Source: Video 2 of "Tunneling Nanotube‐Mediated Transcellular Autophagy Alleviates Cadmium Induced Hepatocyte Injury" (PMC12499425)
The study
The authors expose cultured AML12 cells, a mouse hepatocyte line, to cadmium, a toxic metal that disturbs autophagy, and use fluorescent labels to follow autophagosomes in cells and their neighbours.

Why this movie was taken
It is part of the basic live description of autophagosomes in a mixed culture. Two stable AML12 lines were grown together at 1:1: one expresses RFP-LC3 (shown orange; bright puncta are taken as autophagosomes, diffuse signal is LC3 in the rest of the cell), the other expresses GFP (green, marks the whole cell). Nuclei are stained with Hoechst 33342 (blue). Cells were in 5 µM cadmium and imaged on a high-content analysis system, one image every 2 min according to the paper. It is a single merged-colour panel. No clock or scale bar is visible in the first and last frames; the time since cadmium addition at the first frame is not stated. The file repeats frames (604 frames, about 77 distinct).

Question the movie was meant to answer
In cadmium-treated co-culture, where are the RFP-LC3 puncta over time, relative to both kinds of cell, and do their number or brightness change?

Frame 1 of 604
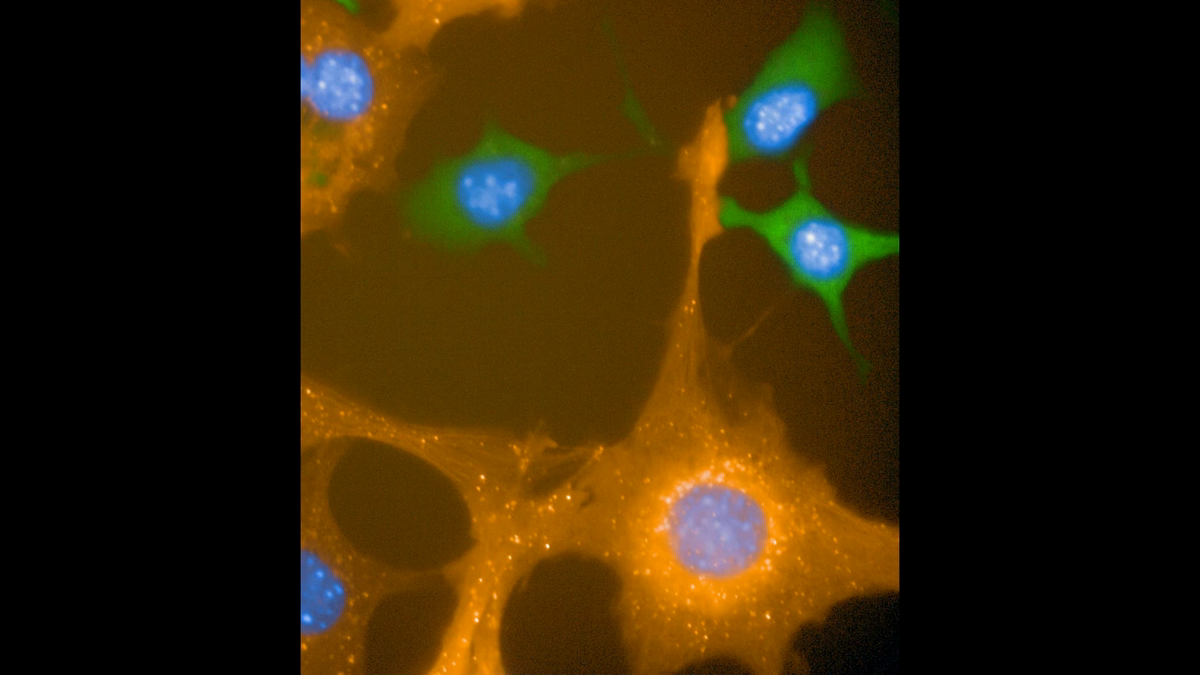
The hepatocytes here are two AML12 lines sharing one dish, so any RFP-LC3 found inside a GFP cell would have to come from a neighbour. LC3 normally sits diffusely in cytosol and nucleus; when autophagy starts, it is lipidated and anchored to the growing membrane that encloses cargo, turning diffuse signal into puncta. Autophagosomes then usually travel along microtubules toward the perinuclear region and fuse with lysosomes. Cadmium can raise puncta number by increasing their formation or by blocking their clearance; in AML12 cells it impairs autophagosome-lysosome fusion (PMC8079953). A count alone cannot separate the two. RFP also resists acid, so some puncta may be autolysosomes.

Autophagy-related structures are already abundant: the large RFP-LC3 cell crowds puncta around its nucleus, with others scattered outward, while diffuse LC3 fills its cytoplasm. Without an untreated control, I cannot attribute this load to cadmium. That cell also extends a long process whose broad end abuts two GFP cells, one of which meets it with a short protrusion. A few puncta lie along the narrow shaft, probably in transit. A third, isolated GFP cell sends a hair-thin process toward the same end, and a faint RFP-channel speck sits where its tip and another thin GFP strand meet, just short of the RFP-LC3 cell. The GFP cell bodies show no clear RFP-LC3 puncta, and all cells look attached with intact nuclei, their bright Hoechst spots being the chromocentres typical of mouse cells. The process end is therefore the contact to watch.

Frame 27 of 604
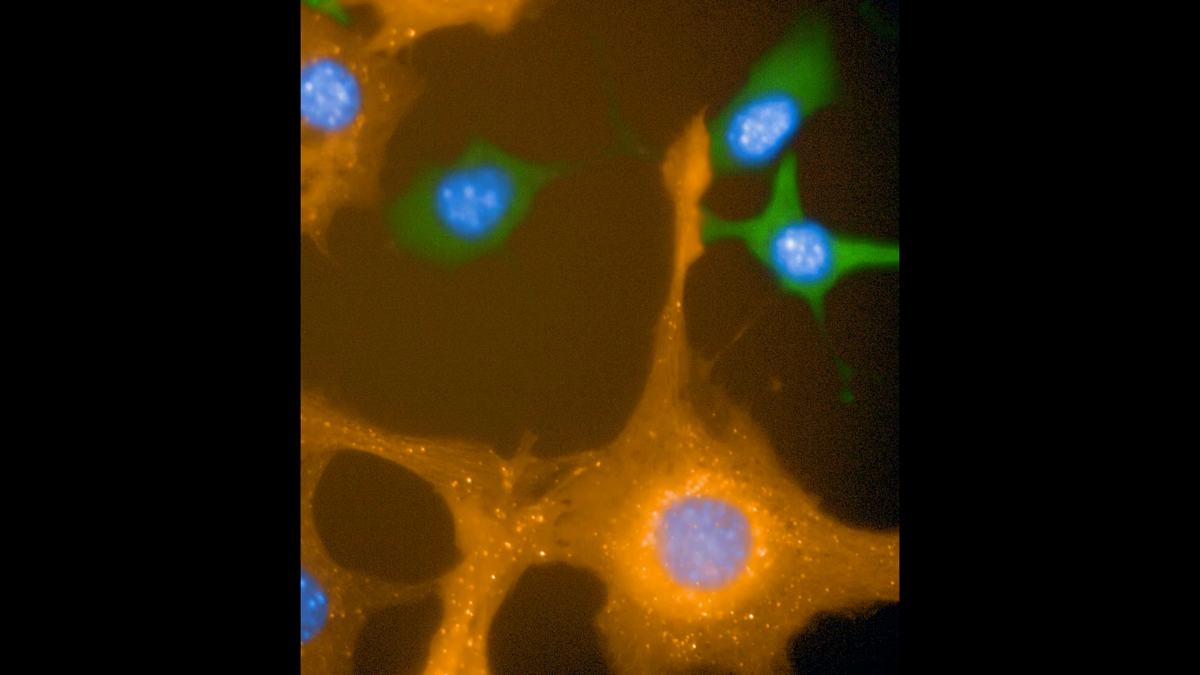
Over roughly six minutes, the GFP cell touching the RFP-LC3 process remodels its arms while keeping that contact. It pushes a thicker protrusion toward the neighbouring GFP cell, most quickly at first, probably by actin assembly at the tip. Its opposite tail thins and ends in small beads, as a retracting process often does, and the arm against the RFP-LC3 process narrows and dims. The isolated GFP cell also loses its thin processes from view, through retraction or slight defocus. The common displacement of all cells is field drift, not migration.

The RFP-LC3 process sharpens at its tip, and a small RFP-positive knob there is lost from view, with no sign of where it went. Several puncta now lie along the shaft, consistent with transport, but two-minute sampling cannot give their direction. The perinuclear crowd persists; focus varies too much to read a change in number. GFP cell bodies still show no clear RFP-LC3 puncta, so contact has not yet produced visible transfer.

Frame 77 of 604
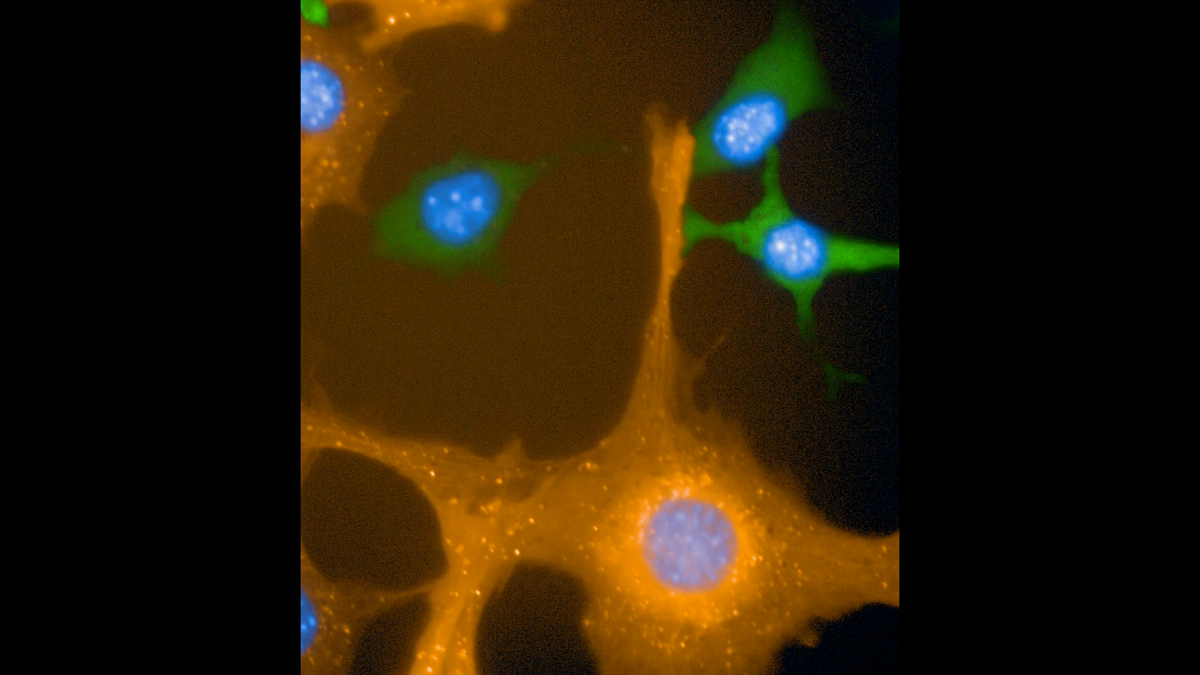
Over about 10 minutes, the RFP-LC3 cell turns the blunt end of its process into a small spreading front. The swollen end flattens and elongates, then forks, sending a thin extension past the GFP contact, probably through actin-driven protrusion. Fine puncta become visible in this end, but sharper focus may reveal them as much as new arrivals would.

The GFP partner's upper arm reaches the neighbouring GFP cell's margin, then narrows, while its other arm stays against the RFP-LC3 process and its foot widens late on. Small GFP-poor spots appear near the arm bases, possibly vacuoles or organelles that exclude GFP, or gaps between surface folds. They show no convincing RFP-LC3, so they are not evidence of uptake. This cell's distant tail tip finally fans out, so my earlier reading of simple retraction was too strong.

The faint RFP-channel speck stays near the end of the isolated GFP cell's thin process, short of the RFP-LC3 cell. The perinuclear puncta remain abundant without a clear trend in number or brightness, and close contact still produces no demonstrable transfer.

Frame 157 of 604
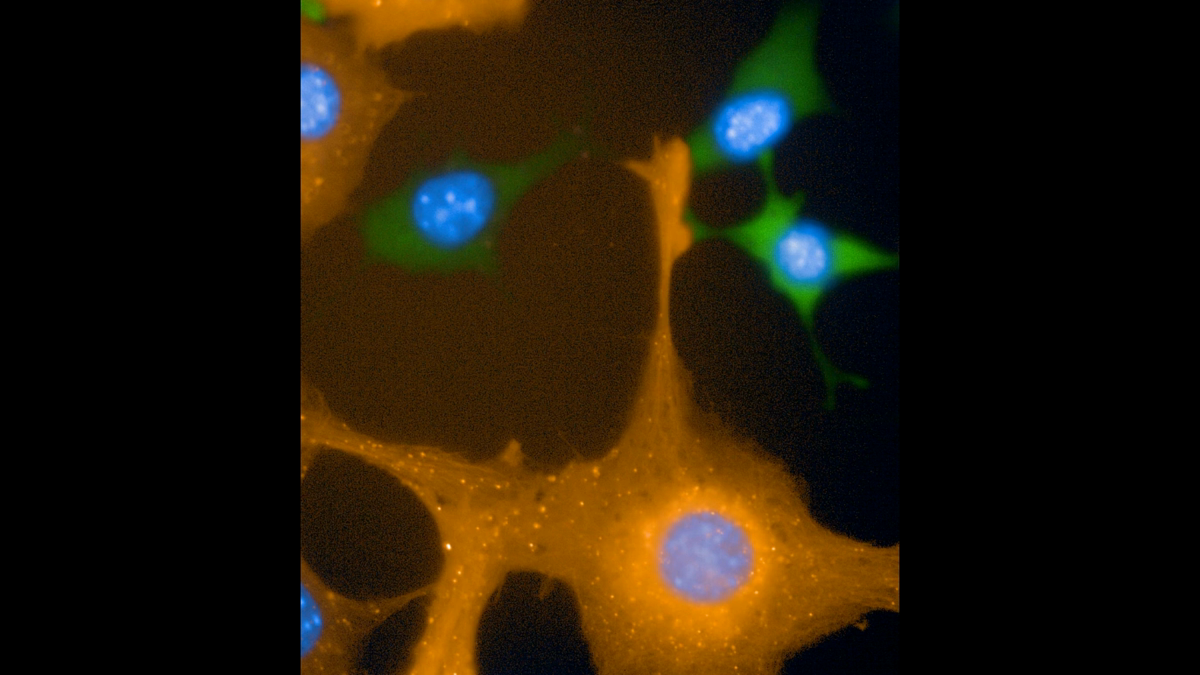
Over about 16 minutes, the RFP-LC3 process redistributes its protrusive activity. The fork at its end condenses and sends a pointed branch away from the GFP contact, while the shaft thins and a blunt bulge forms, most clearly at the end, where the GFP arm meets it. Actin-driven protrusion with pressure or contraction could explain this. A side spike near the shaft's base withdraws about midway.

The GFP partner first thickens its distant tail, with the swelling shifting outward before the tail thins again, probably a pulse of cytoplasm along the arm. Its body then broadens as the arm against the RFP-LC3 process narrows and dims. The isolated GFP cell's process thickens and becomes more visible, and the faint RFP-channel speck at its end draws nearer to that cell's nucleus by almost half a nuclear diameter, coming to lie at the process edge. Debris lying on the substrate would not be expected to follow the cell, so this speck is probably attached to or inside the process; its identity and source are unknown.

The perinuclear RFP-LC3 crowd persists, looking weaker only at the end, when focus shifts and peripheral fibres sharpen, so clearance cannot be inferred. No convincing puncta appear inside the GFP cell bodies.

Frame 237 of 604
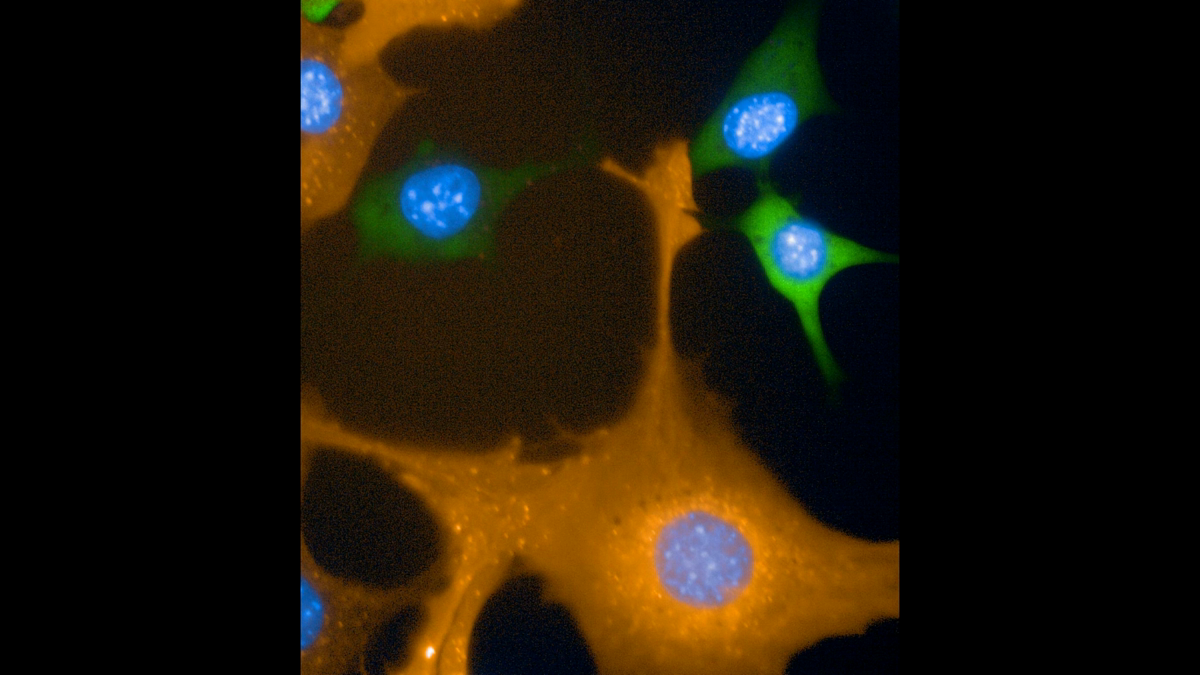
Over about 16 minutes, the contact between the RFP-LC3 process and its GFP partner looks increasingly strained. The GFP arm thins to a faint strand, while the bulge facing it is drawn into a point along that strand and a notch opens beside it. Adhesion pulled by contractile arms would explain this, although the RFP-LC3 cell could be protruding on its own. The same process lengthens its opposite branch, which ends in a small knob near the isolated GFP cell's faint process; contact is not resolved.

The GFP partner repeats its tail pulse: the thin tail fades, a cytoplasmic swelling emerges from the body and fills it to a blunt lobe, then the tail narrows. Contraction of the body could drive this flow.

Faint RFP-channel specks now move down the isolated GFP cell's process toward its body while the process stays extended: the leading one covers more than half a nuclear diameter and a second lies behind it. Movement toward the nucleus along a process suggests transport inside that cell. The specks also carry some signal in the Hoechst image, unlike the puncta of RFP-LC3 cells, so the cell's own autofluorescent lysosomes are as possible as acquired RFP-LC3.

RFP-LC3 puncta appear briefly in the process end and remain around the large cell's nucleus, but shifting focus blurs the peripheral ones, so a change in number cannot be read. The GFP partner still shows none.

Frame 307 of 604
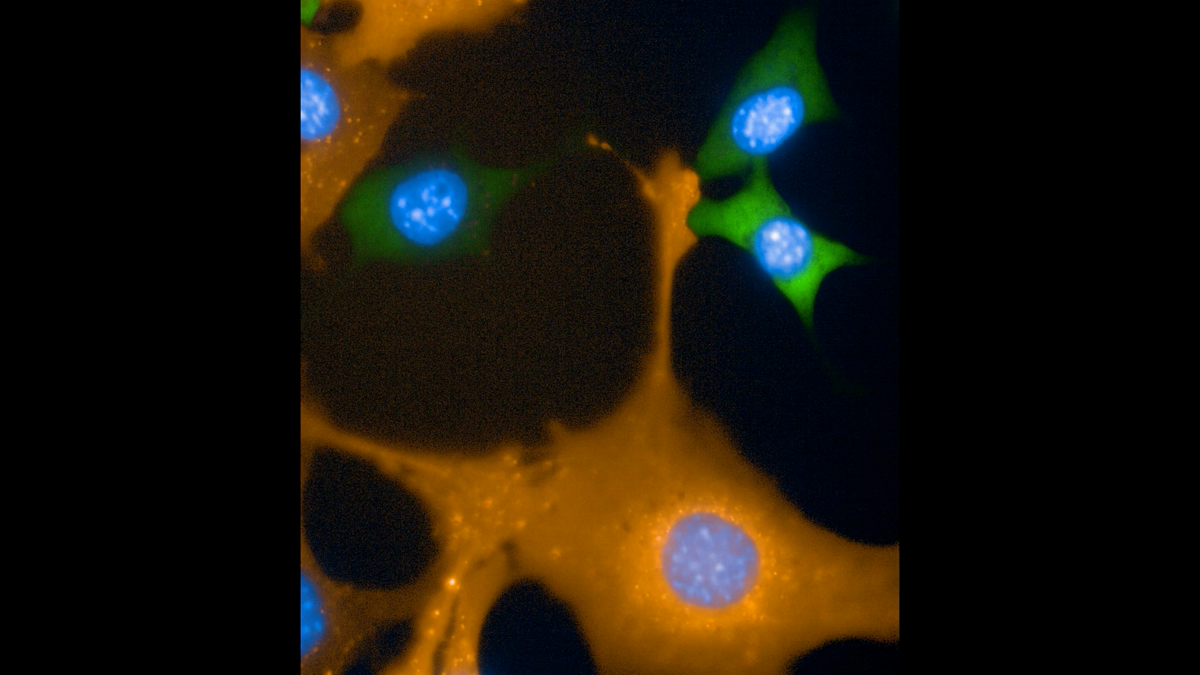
The GFP partner reverses its polarity over about 14 minutes, withdrawing cytoplasm from its distant tail and refilling the arm against the RFP-LC3 process. Its upper body broadens first; then the faint arm thickens into a blunt lobe that fills the notch, while the tail drains to a barely visible strand and the nucleus shifts toward the contact. Rear contraction driving cytoplasm forward, with actin-based protrusion at the contact, would explain this. Its upper arm also meets the neighbouring GFP cell again. The RFP-LC3 process cups the lobe, and its opposite branch thins late to a beaded strand with a bright end, suggesting retraction or stretching.

The isolated GFP cell is no longer isolated: within the first few minutes its body, creeping away from the process, meets the edge of another RFP-LC3 cell and lies along it, giving the field a second contact between the lines. On its far side the leading RFP-channel speck arrives beside the nucleus and others follow down the process, so inward transport probably continues. These specks do not come from the new contact, since they arrive from the opposite side.

Bright RFP-LC3 puncta lie in the process end, some close to the GFP partner, but none convincingly crosses it. The perinuclear crowd persists without a readable trend, since focus still shifts.

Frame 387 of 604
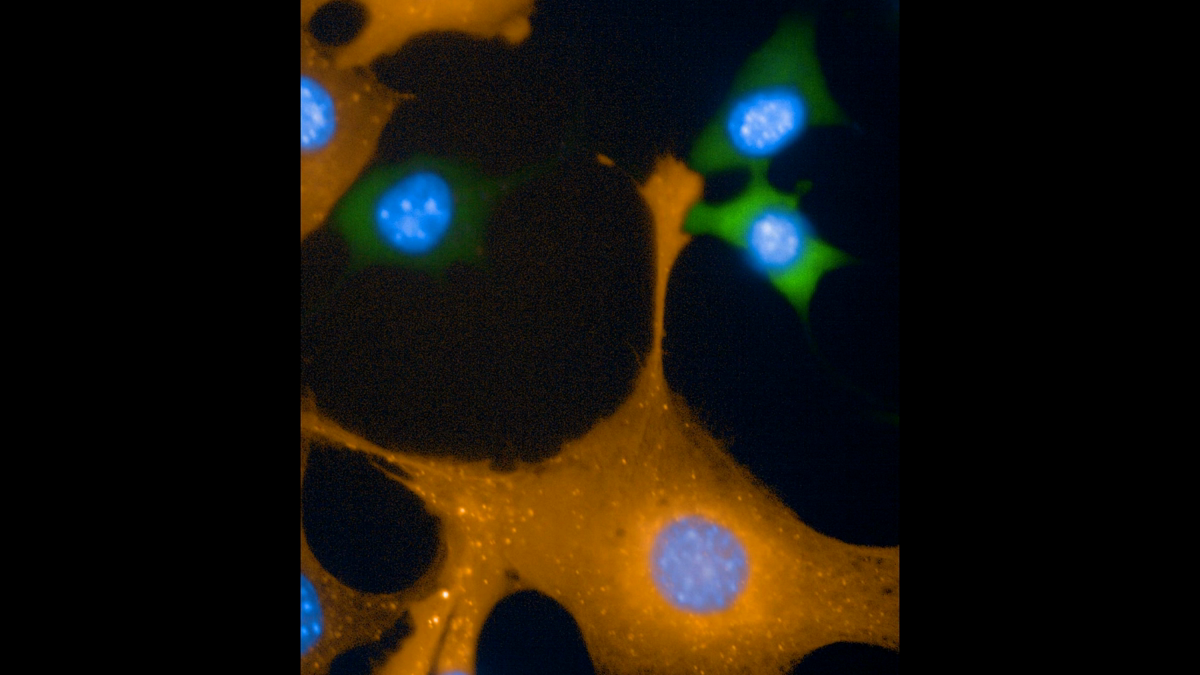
The RFP-LC3 cell reels in its slender opposite branch over about 16 minutes, while its broad contact with the GFP partner holds. The branch's inner bead slides toward the process end and merges with it, and the outer bead holds its place before drawing in late. A faint strand still joins that bead to the process, so retraction under tension fits better than a break. A spike on the margin near the process base flattens, and a separate knob rises there briefly and is gone, smoothing the edge.

The GFP partner keeps its body and contact arm filled while its tail stays drained, so the polarity switch persists; a small knobbed protrusion appears late on its upper side.

Puncta become conspicuous across the RFP-LC3 cell's lamella as the perinuclear crowd blurs. Nuclei soften and fine filopodia at the process base sharpen, so focus has probably moved toward the flatter cell base; outward movement of autophagosomes cannot be inferred.

The other GFP cell spreads further along its RFP-LC3 neighbour. The last speck followed along its process edge reaches the body, and several faint RFP-channel specks now sit between its nucleus and the process, the usual place for lysosomes. They move with the cell, so loose substrate debris is unlikely, but whether they hold RFP-LC3 is unresolved.

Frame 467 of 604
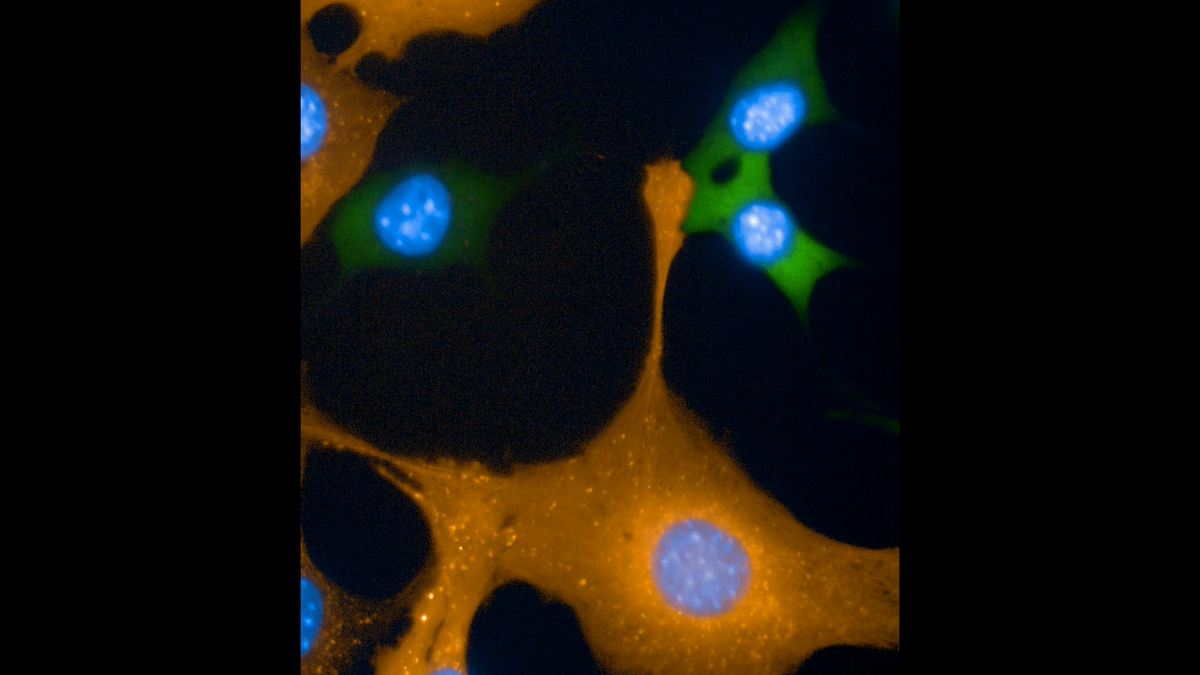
The GFP partner converts its narrow contact arm into a broad sheet over about 16 minutes, extending its polarity switch. Cytoplasm fills the space between it and the neighbouring GFP cell, cutting the gap between them by more than half to a small enclosed hole, while the nucleus shifts toward the contact. Actin-driven spreading along both neighbours probably does this; their shared GFP hides the boundary, so fusion cannot be inferred. The knobbed protrusion is reabsorbed.

The RFP-LC3 process withdraws its opposite branch and leaves part of it behind. The outer bead stretches into a spindle that thickens the strand about midway; then, within two minutes, the strand parts, the inner piece springs back to a stub and a faint fragment stays on the substrate. Sudden recoil shows the branch was under tension and still stuck at its tip. In other migrating cells, vesicles called migrasomes form on such retraction fibres and can be taken up by neighbours (PMC11473597), but nothing here identifies this fragment as one.

A few puncta appear in the process end beside the enlarged GFP interface, though focus also sharpens. None convincingly enters the GFP partner, so even wider contact gives no demonstrable transfer there. Faint specks persist beside the other GFP cell's nucleus. The perinuclear crowd in the large cell shows no clear trend.

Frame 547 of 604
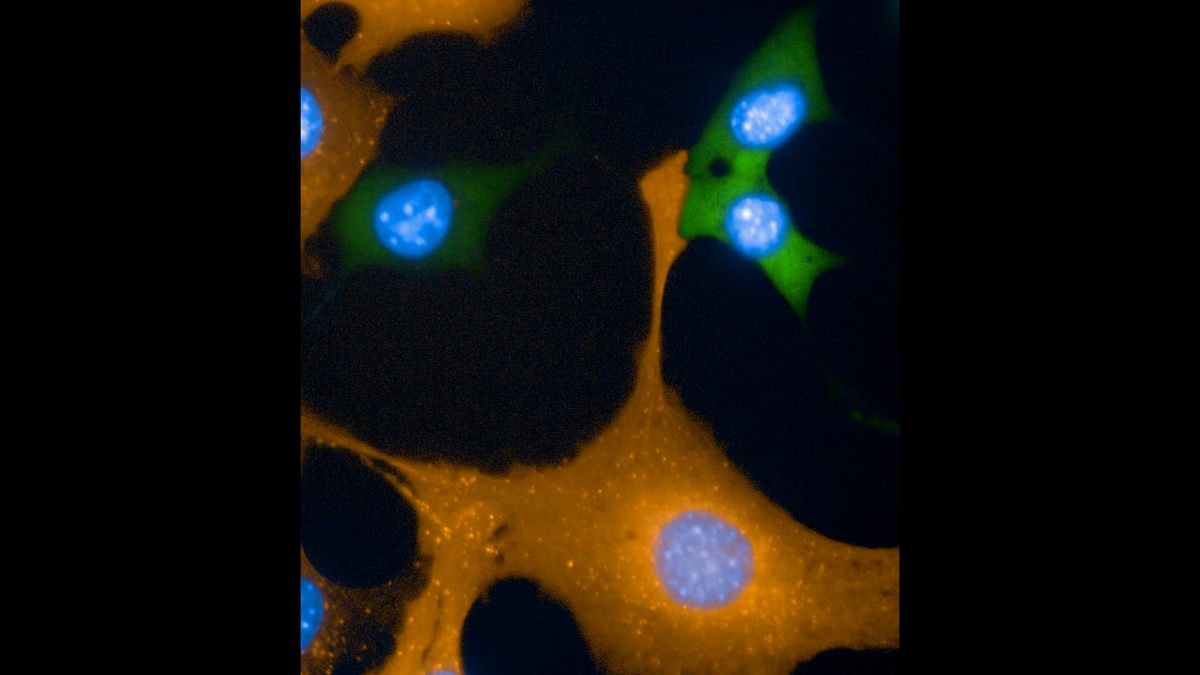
The RFP-LC3 process and its GFP partner keep reshaping a shared edge over about 16 minutes. The process first bulges into the GFP sheet; later the GFP cell advances beside it and the interface straightens. The process end tapers and sends a pointed flap up along the GFP margin, mostly late, while its upper shaft thickens. Actin-driven protrusion on both sides of an adhesive contact, with cytoplasm flowing into the process, would explain this. The enclosed hole between the GFP cells shrinks mainly in the first half, then rounds up with little further loss of area, as the partner's nucleus moves slightly toward the contact, so its polarity switch persists. Its remote tail remnant looks more beaded, consistent with retraction.

Fine RFP-LC3 puncta remain in the process end, but none convincingly crosses into the GFP partner. The brightest puncta in the RFP-expressing arm beside the large cell shift along it early on and are gone by about midway; transport out of view probably explains at least one, with loss of focus or clearance possible for the rest. The perinuclear crowd shows no clear trend.

The other GFP cell stays against its RFP-LC3 neighbour with no punctum seen crossing that edge, and its faint juxtanuclear specks persist unresolved. The fragment shed by the branch remains outside the cells.

